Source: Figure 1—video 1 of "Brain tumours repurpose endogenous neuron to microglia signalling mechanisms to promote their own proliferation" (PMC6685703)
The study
The authors express the human oncogene AKT1 in neural cells of living zebrafish larvae, film the brain, and test whether and how microglia make contact with these cells, and whether such contact matters to them.

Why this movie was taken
It is the control, without the oncogene, for a matching movie of AKT1-expressing cells. Larvae of the mpeg1:EGFP line have all macrophages, including microglia, labelled green. Some neural cells are red: they carry tagRFP only, switched on through the neural beta tubulin (NBT) promoter. An on-screen label names red as neural cells and green as microglia/macrophages. One panel, living anaesthetised larva mounted dorsal side down in agarose, about 5 days old (the age given for the figure's images). Spinning disk confocal, 20x objective, an image every 2 min for about 3 h; the printed clock runs from 0:00:00 to 2:56:01. Scale bar 30 µm.

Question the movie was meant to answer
How do microglia look, move and behave over time in a brain containing control red neural cells, and what contact, if any, do they make with them?

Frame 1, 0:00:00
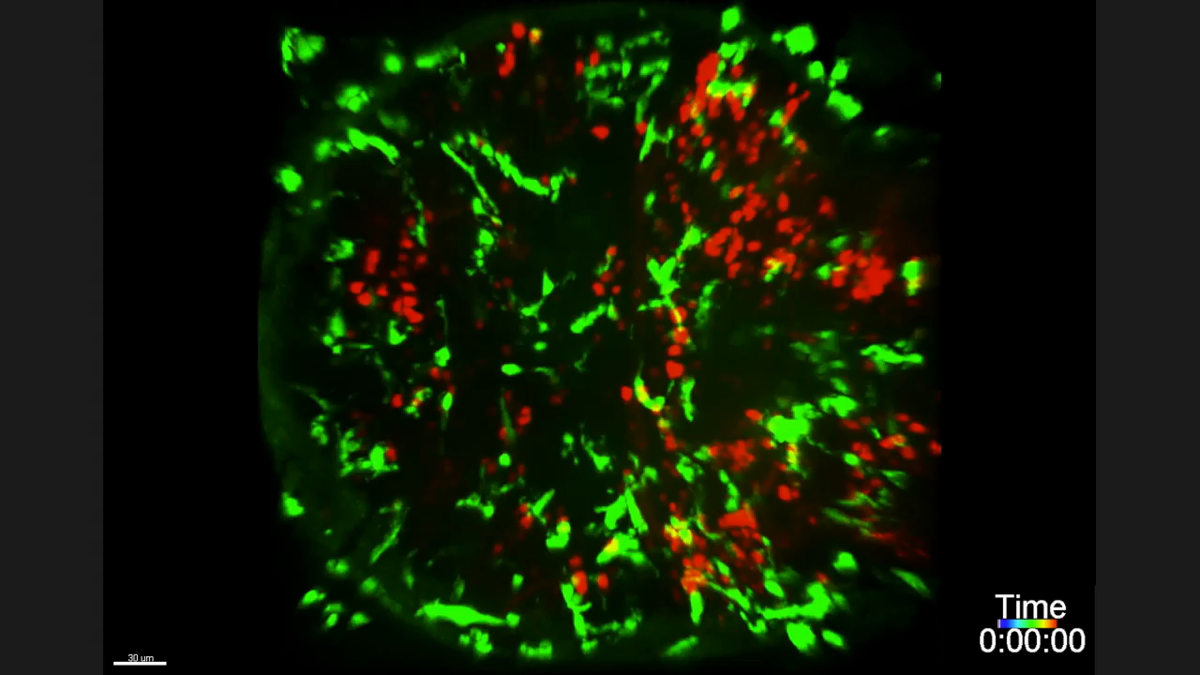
The brain of a roughly 5-day-old larva holds two labelled populations here: neural cells making tagRFP from the NBT promoter, and macrophages, including the brain's resident microglia, making EGFP from mpeg1. In zebrafish, early macrophages colonise the brain by about 55 hours, in a way that depends partly on dying cells, and take on microglial traits around 60 hours [PMC8651297]. Microglia extend and retract processes to sample their neighbours and clear apoptotic cells. Since these neural cells carry no AKT1, the movie probes that baseline: how microglia move, and how often and how long they touch control neural cells.

At the start, the neural cells form a mosaic, with compact, rounded bodies scattered singly or in clusters, so most of the neurons around them are unlabelled. The microglia are spread among them without massing around tagRFP cells. Their shapes vary from compact bodies to elongated or branched cells with slender processes, as expected of mobile surveying cells caught at different moments. Many EGFP cells around the rim of the head are probably macrophages outside the brain, which mpeg1 cannot distinguish from microglia.

A few microglia abut or overlap tagRFP cells. This could be contact, engulfed neural material, or simply cells at different depths if the image is a projection; one frame cannot decide.

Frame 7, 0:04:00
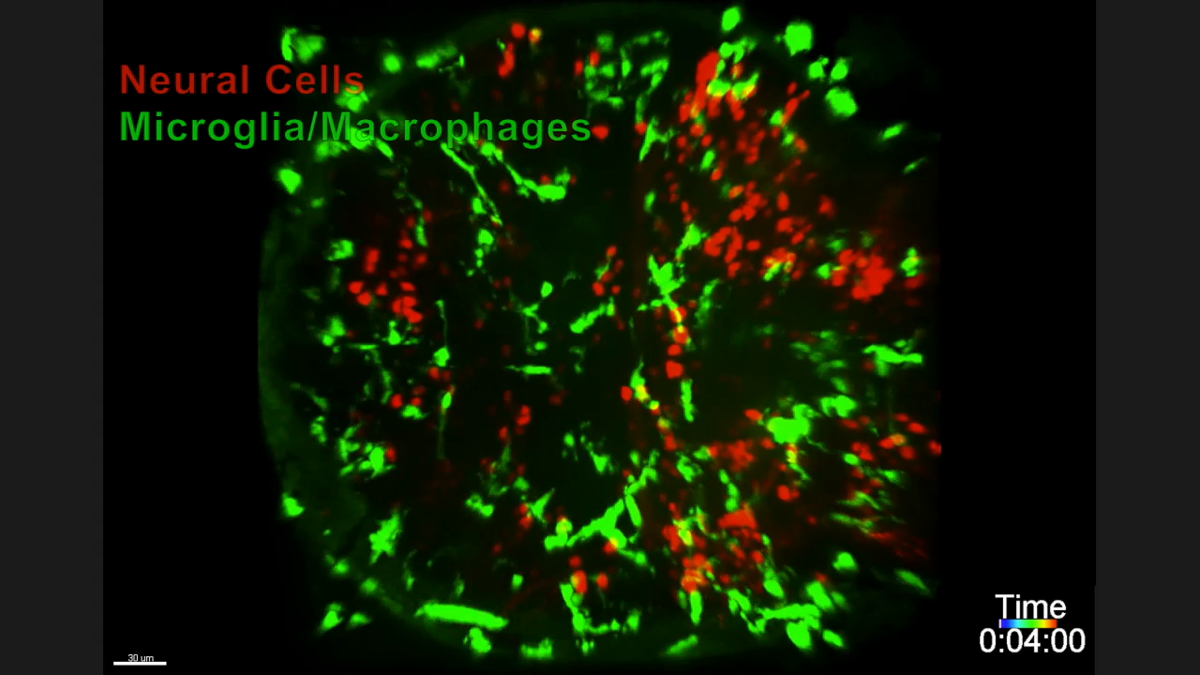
The microglia are actively surveying: within four minutes, several have remodelled their shape, while the tagRFP neural cells have stayed almost exactly in place. That fixed background makes drift of the larva an unlikely cause. Toward one side of the brain, an elongated EGFP cell pulls into a star shape with several short arms. Another has sent a thin process tens of micrometres long away from its body, already visible at two minutes. Near the middle, a triangular cell rounds up while a compact oval one stretches into a thin rod, so extension and retraction occur side by side without a shared direction. Such changes probably reflect actin-driven protrusion and retraction.

Some overlaps with tagRFP cells also shift: one microglial cell beside a small neural group moves to its edge, and the neural cells remain. This fits brief contact rather than engulfment, though separation in depth remains possible. I see no general movement of microglia toward tagRFP cells.

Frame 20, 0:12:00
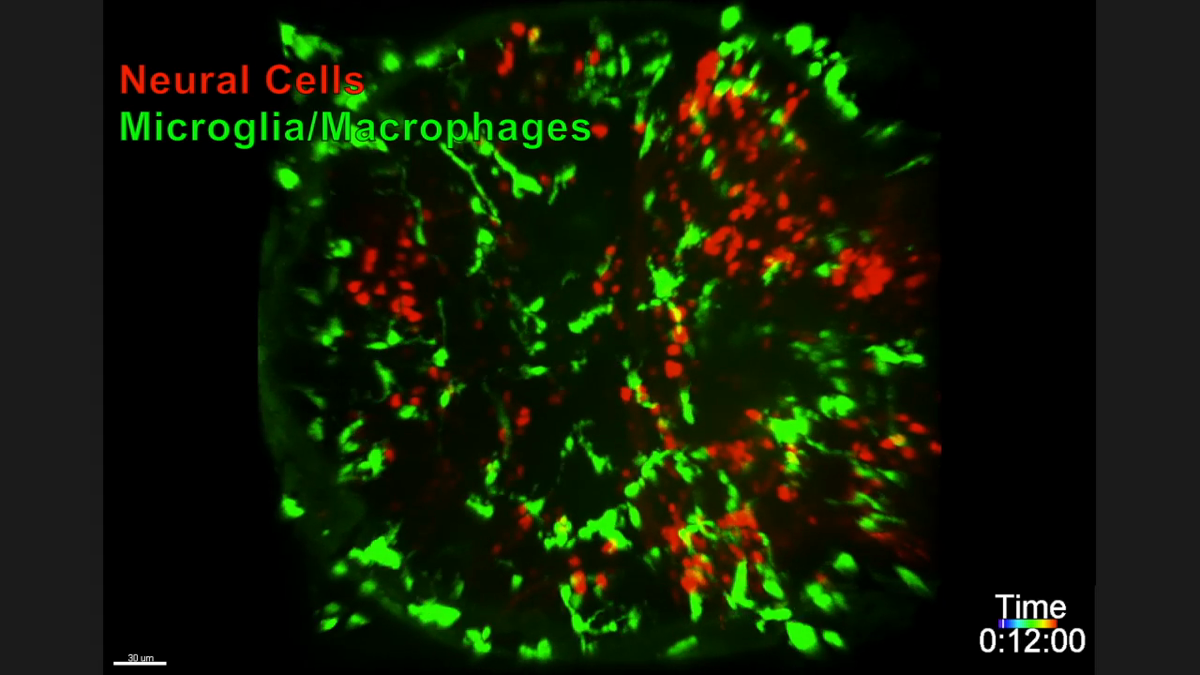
The microglia keep surveying by exchanging one set of processes for another, while most of their bodies stay put. The cell that held a thin process of nearly 30 µm pulls it in, the process fading by eight minutes and essentially gone by twelve. Over the same period a nearby cell sends a faint, slender extension, about 40 µm long by 0:12, past several tagRFP neural cells, which do not move. The star-shaped cell exchanges its short arms for a broader, more polarised body. In the outer part of one brain half, more than 100 µm from the midline, a long arm that seemed to join a large branched cell to its neighbours comes free by about 0:06 and is drawn toward the midline side. It therefore behaves as a separate elongated cell, while the branched cell keeps a lobed body. This turnover probably reflects local actin assembly in some protrusions and contraction in others.

Contacts appear to differ in duration: overlap with a row of tagRFP cells at the midline persists throughout these eight minutes. The persistence could mean sustained contact, ingested tagRFP material or stacking in depth. No tagRFP group gathers additional microglia.

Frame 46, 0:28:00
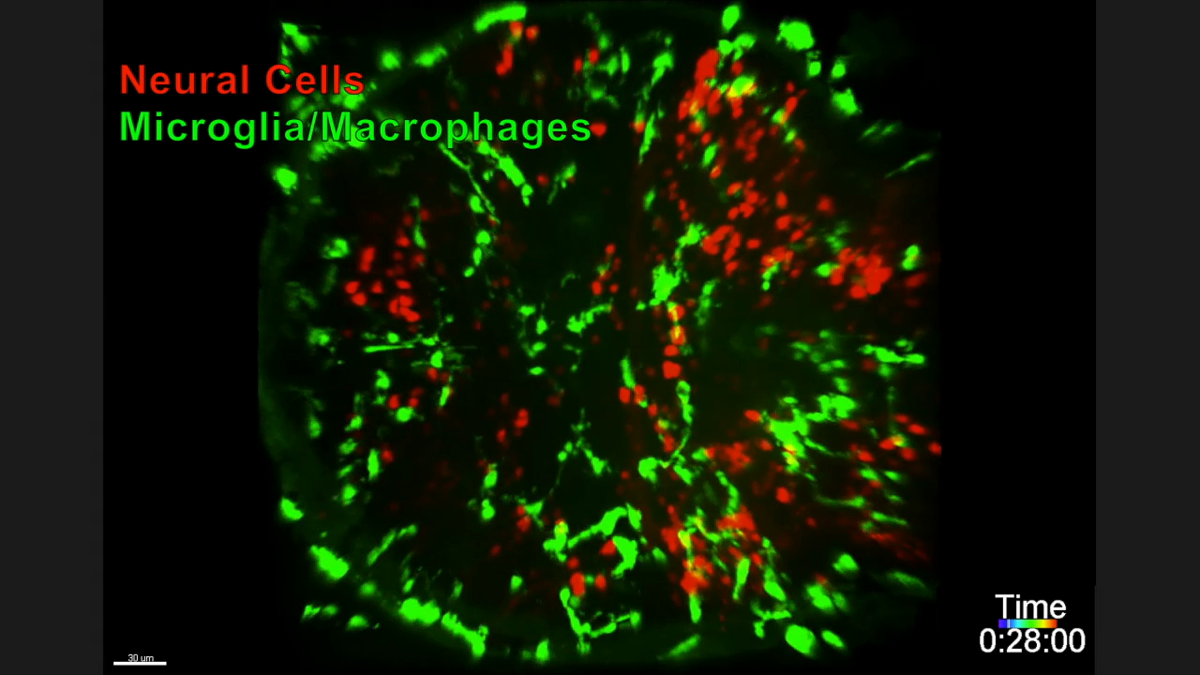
The microglia now commit some of their remodelling to larger reach. The big lobed cell in the outer part of the brain half spreads by about 0:20 into an arch over a few tagRFP neural cells; by 0:28 its connecting arm has thinned and much of its bulk lies at the far end. Those neural cells neither move nor visibly shrink, so this looks more like a microglial cell working around them than engulfing them, although depth is unresolved.

The faint, slender extension seen earlier comes free of the cell it grew beside by about 0:14. Its trailing end then travels some 50 µm toward a cell at the midline, at roughly 4 µm per minute, and the strand is nearly gone by 0:28. A thin migrating cell explains this at least as well as a process withdrawn by the receiving cell. Nearby, beside a tagRFP group just off the midline, another EGFP cell lengthens into a straight process of about 35 µm. Near the rim, a star-shaped cell rounds up and shifts outward by roughly 25 µm, so some EGFP cells, perhaps macrophages outside the brain, relocate their bodies too. A fine beaded process on a branched cell, nearer the midline than the arch, lasts throughout, showing that not all protrusions turn over quickly. Microglia still show no collective approach to tagRFP cells.

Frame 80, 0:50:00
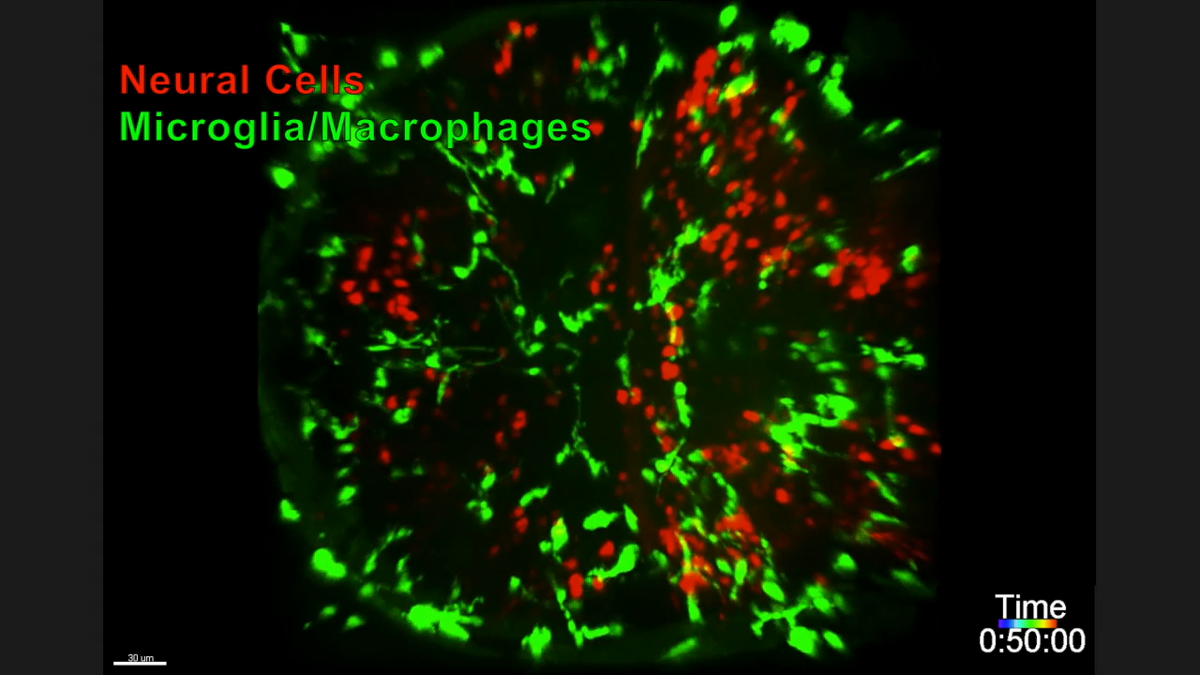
The microglia redirect their reach along new paths, and one makes an apparent contact with tagRFP cells that starts and partly ends. The arch in the outer part of the brain half separates at about 0:30 into an inner and an outer lobe that stay apart, so it was either two overlapping cells or one that split. By 0:32 the outer lobe sends out an arm that runs along two tagRFP cells and overlaps both between about 0:38 and 0:48. By 0:50 it has left the farther neural cell, while its tip still overlaps the nearer one at a reduced level. Both neural cells remain in place, so this looks like transient sampling rather than engulfment, though depth is still unresolved.

The branched cell nearer the brain's centre loses its fine beaded process by about 0:40 while extending another, roughly 50 µm long, in almost the opposite direction, toward the midline. Beside the tagRFP group just off the midline, slender extensions regrow along the midline, one ending in a curve near a tagRFP cell. Local actin assembly, perhaps with microtubule support in the longest processes, could drive this switching. There is still no massing around tagRFP cells.

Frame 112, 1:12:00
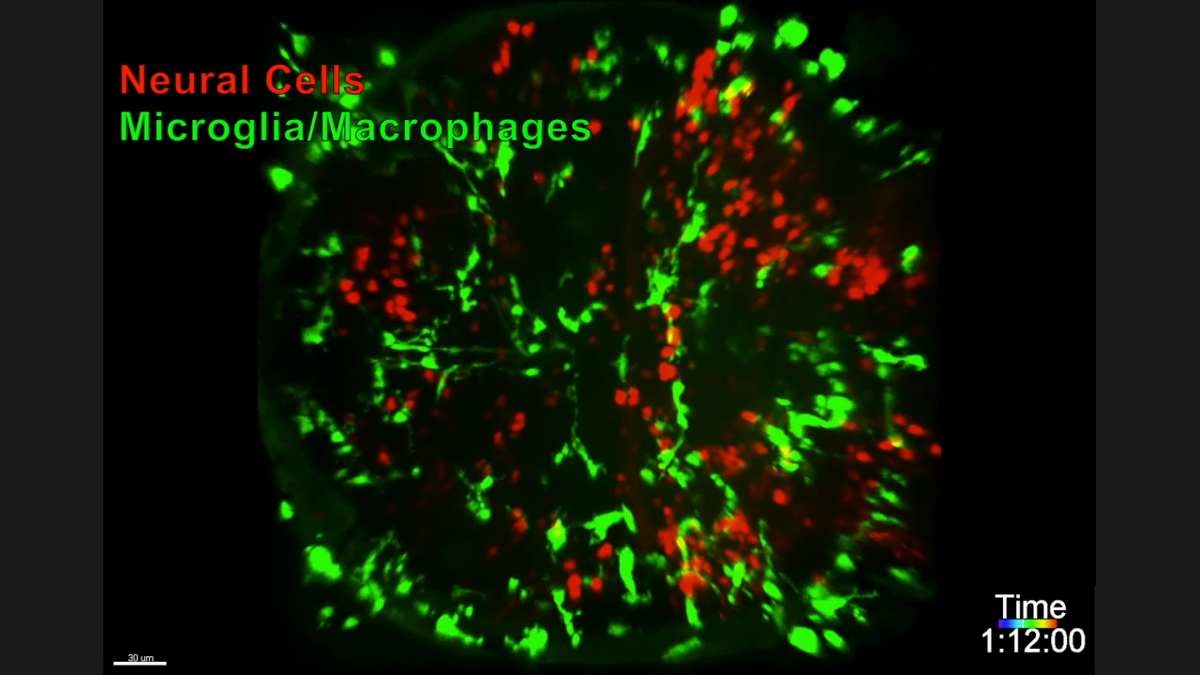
The microglia now show both ends of a contact, as one mobile cell leaves a tagRFP group and touches another tagRFP cell. In the outer part of the brain half, the elongated microglial cell lying against a small neural group at 0:50 draws its tapering arm off by about 1:04 and becomes ragged and many-armed. By 1:12 it has drawn together and realigned with a gap between it and that group, but a short arm overlaps a neighbouring tagRFP cell at about 1:06 and again at 1:12. All these neural cells remain in place. This argues against wholesale engulfment and suggests serial sampling; actomyosin contraction with new actin-driven protrusion probably reshapes the cell.

Just beside it, two EGFP cells separate at 0:50 come to meet, at least in this view. A smaller elongated neighbour shrinks and vanishes by about 1:10. It may have moved out of the imaged depth; death cannot be excluded.

Beyond the end of the midline tagRFP row, a branched EGFP cell sends a thin process away from the midline among tagRFP cells by 1:12, and a small EGFP bead appears beside a dim tagRFP cell from about 1:00. The curved extension along the midline withdraws. The roughly 50 µm process near the centre persists but thins, so reach is stable in some cells and brief in others. Microglia still do not accumulate around tagRFP cells.

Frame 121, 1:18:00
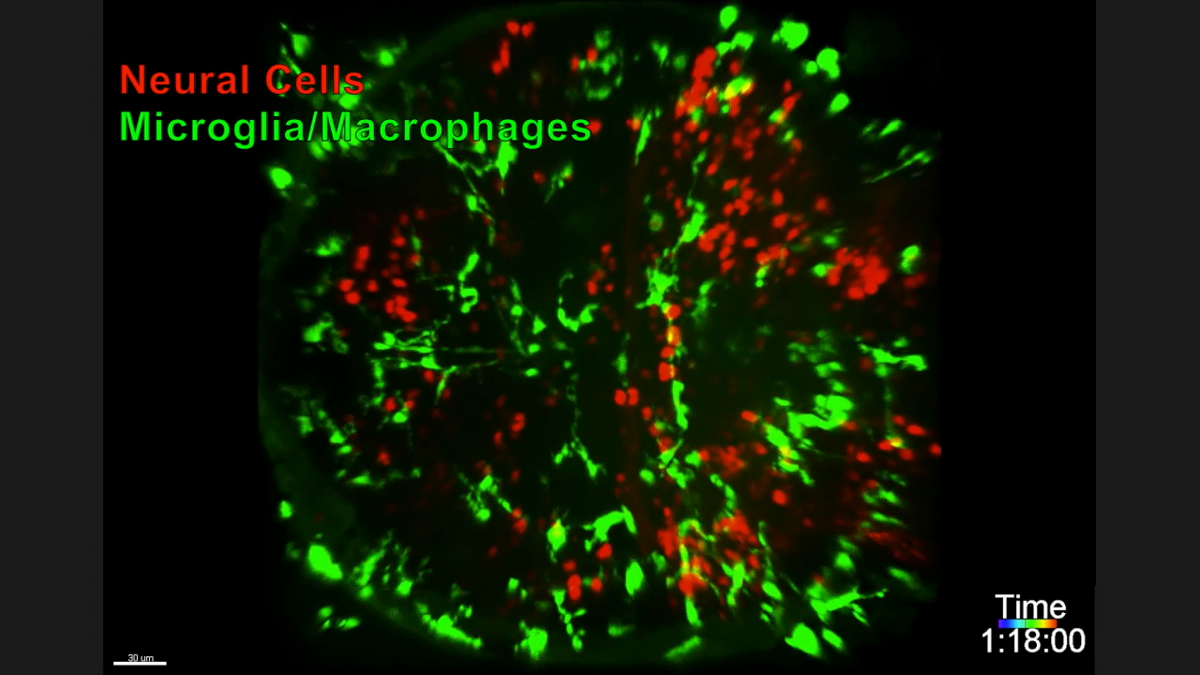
The microglia switch rapidly between contraction and outreach. The elongated cell that left the small neural group shortens from roughly 30 µm into a rounded body with a few side arms by 1:16, then into a compact oval by 1:18. It also pulls off the neighbouring tagRFP cell that it overlapped at 1:12, so that touch lasted only minutes, and it does not return to the first group. Actomyosin contraction probably drives this rounding, perhaps before it repolarises.

Meanwhile, a lobed microglial cell farther inside sends out an arm of about 20 µm between 1:16 and 1:18, ending beside a tagRFP neural cell. That speed fits actin-driven protrusion, but whether the tip touches the neural cell is unresolved. Another microglial cell hooks one end.

Beyond the end of the midline tagRFP row, about 70 µm to one side of the midline, an EGFP ring closes around the dim tagRFP cell beside which the bead lay, starting by about 1:16 and brightening by 1:18. The tagRFP signal was there beforehand and changes little, while EGFP over it rises severalfold. A microglial cell is therefore probably wrapping or moving over that neural cell, although a round EGFP cell at another depth could look similar. Neighbouring neural cells stay in place.

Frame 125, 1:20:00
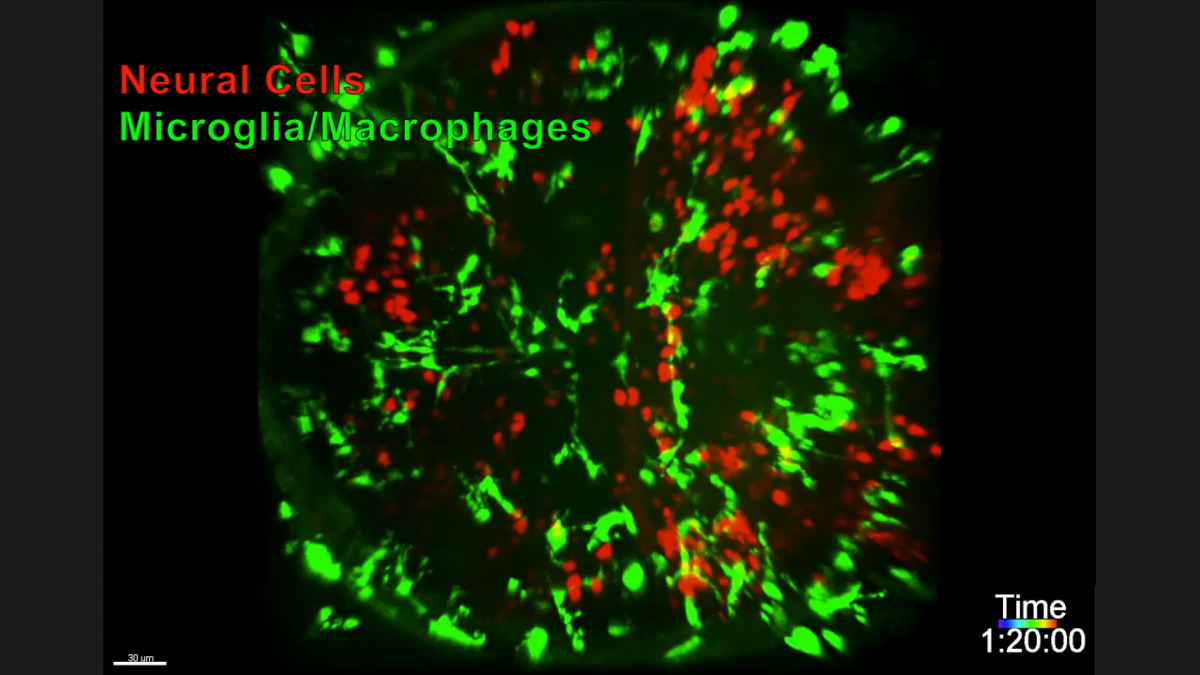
The microglia turn tentative outreach into thicker contacts while other cells round up. One lobed cell, probably the one that extended an arm by 1:18, gathers much of its EGFP-filled volume into a stout bar whose tip now meets or overlaps the tagRFP neural cell it had reached. The whole image brightens by about a quarter in both channels here, but the bar also thickens relative to other cells. Cytoplasm has probably flowed into an actin-built protrusion, as happens when a microglial cell strengthens a contact or prepares to shift its body. The neural cell neither moves nor shrinks, so engulfment is not shown, and depth remains unresolved.

The contracted cell in the outer part of the brain half becomes rounder still, without repolarising. Its neighbour bends into a fuller arch; a faint strand toward the next EGFP cell was present before and shows as small beads now.

The ring fills in to a nearly continuous EGFP-bright sphere about 9 µm across over the dim tagRFP cell, while the adjacent elongated EGFP cell dwindles. This suggests that the EGFP cell moved onto, or closed around, the neural cell. Overlap with the midline tagRFP row also persists, and microglia still do not gather there.

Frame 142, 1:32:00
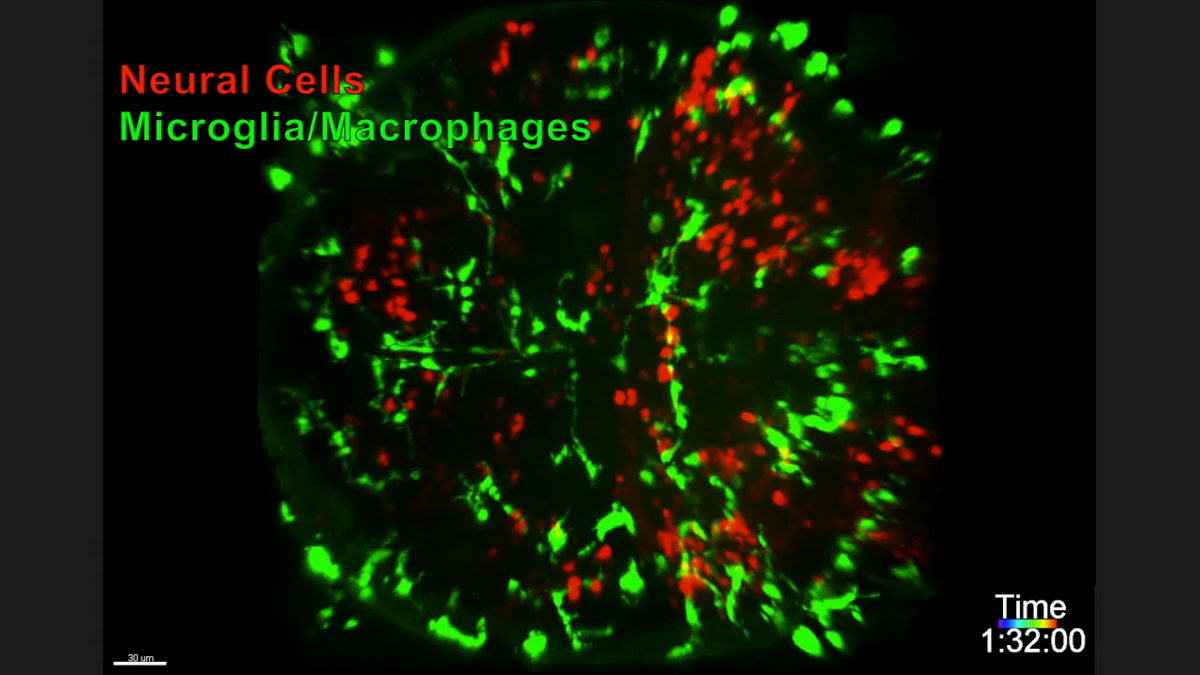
The microglia now withdraw more bulk than they add, yet some contacts outlast the withdrawal. The lobed cell whose stout bar met a tagRFP neural cell returns that mass to a ragged body with several short arms by 1:32. A beaded thread stays behind, with its end still on the neural cell, so the cell keeps a thin contact after the bulk has gone. The neural cell stays in place, which fits sustained touch rather than engulfment. Beside the tagRFP group just off the midline, an elongated branched microglial cell breaks up into a cluster of short lobes, probably by actomyosin contraction; in this view it could also be several cells.

The rounded cell in the outer part of the brain half remains compact, then shows a short pointed tip by 1:32, perhaps the start of repolarisation. Its arched neighbour keeps its shape while the trailing end shortens and becomes finely fingered.

At the midline, an elongated EGFP cell beside the tagRFP row pushes its tip onto one more cell of that row, and the EGFP signal over this cell roughly doubles. The large branched cell there and the long central process persist, so stable and labile protrusions coexist. Both channels fall back to their earlier brightness, which makes faint processes look weaker. The EGFP sphere over the dim tagRFP cell persists, and microglia still do not gather around neural cells.

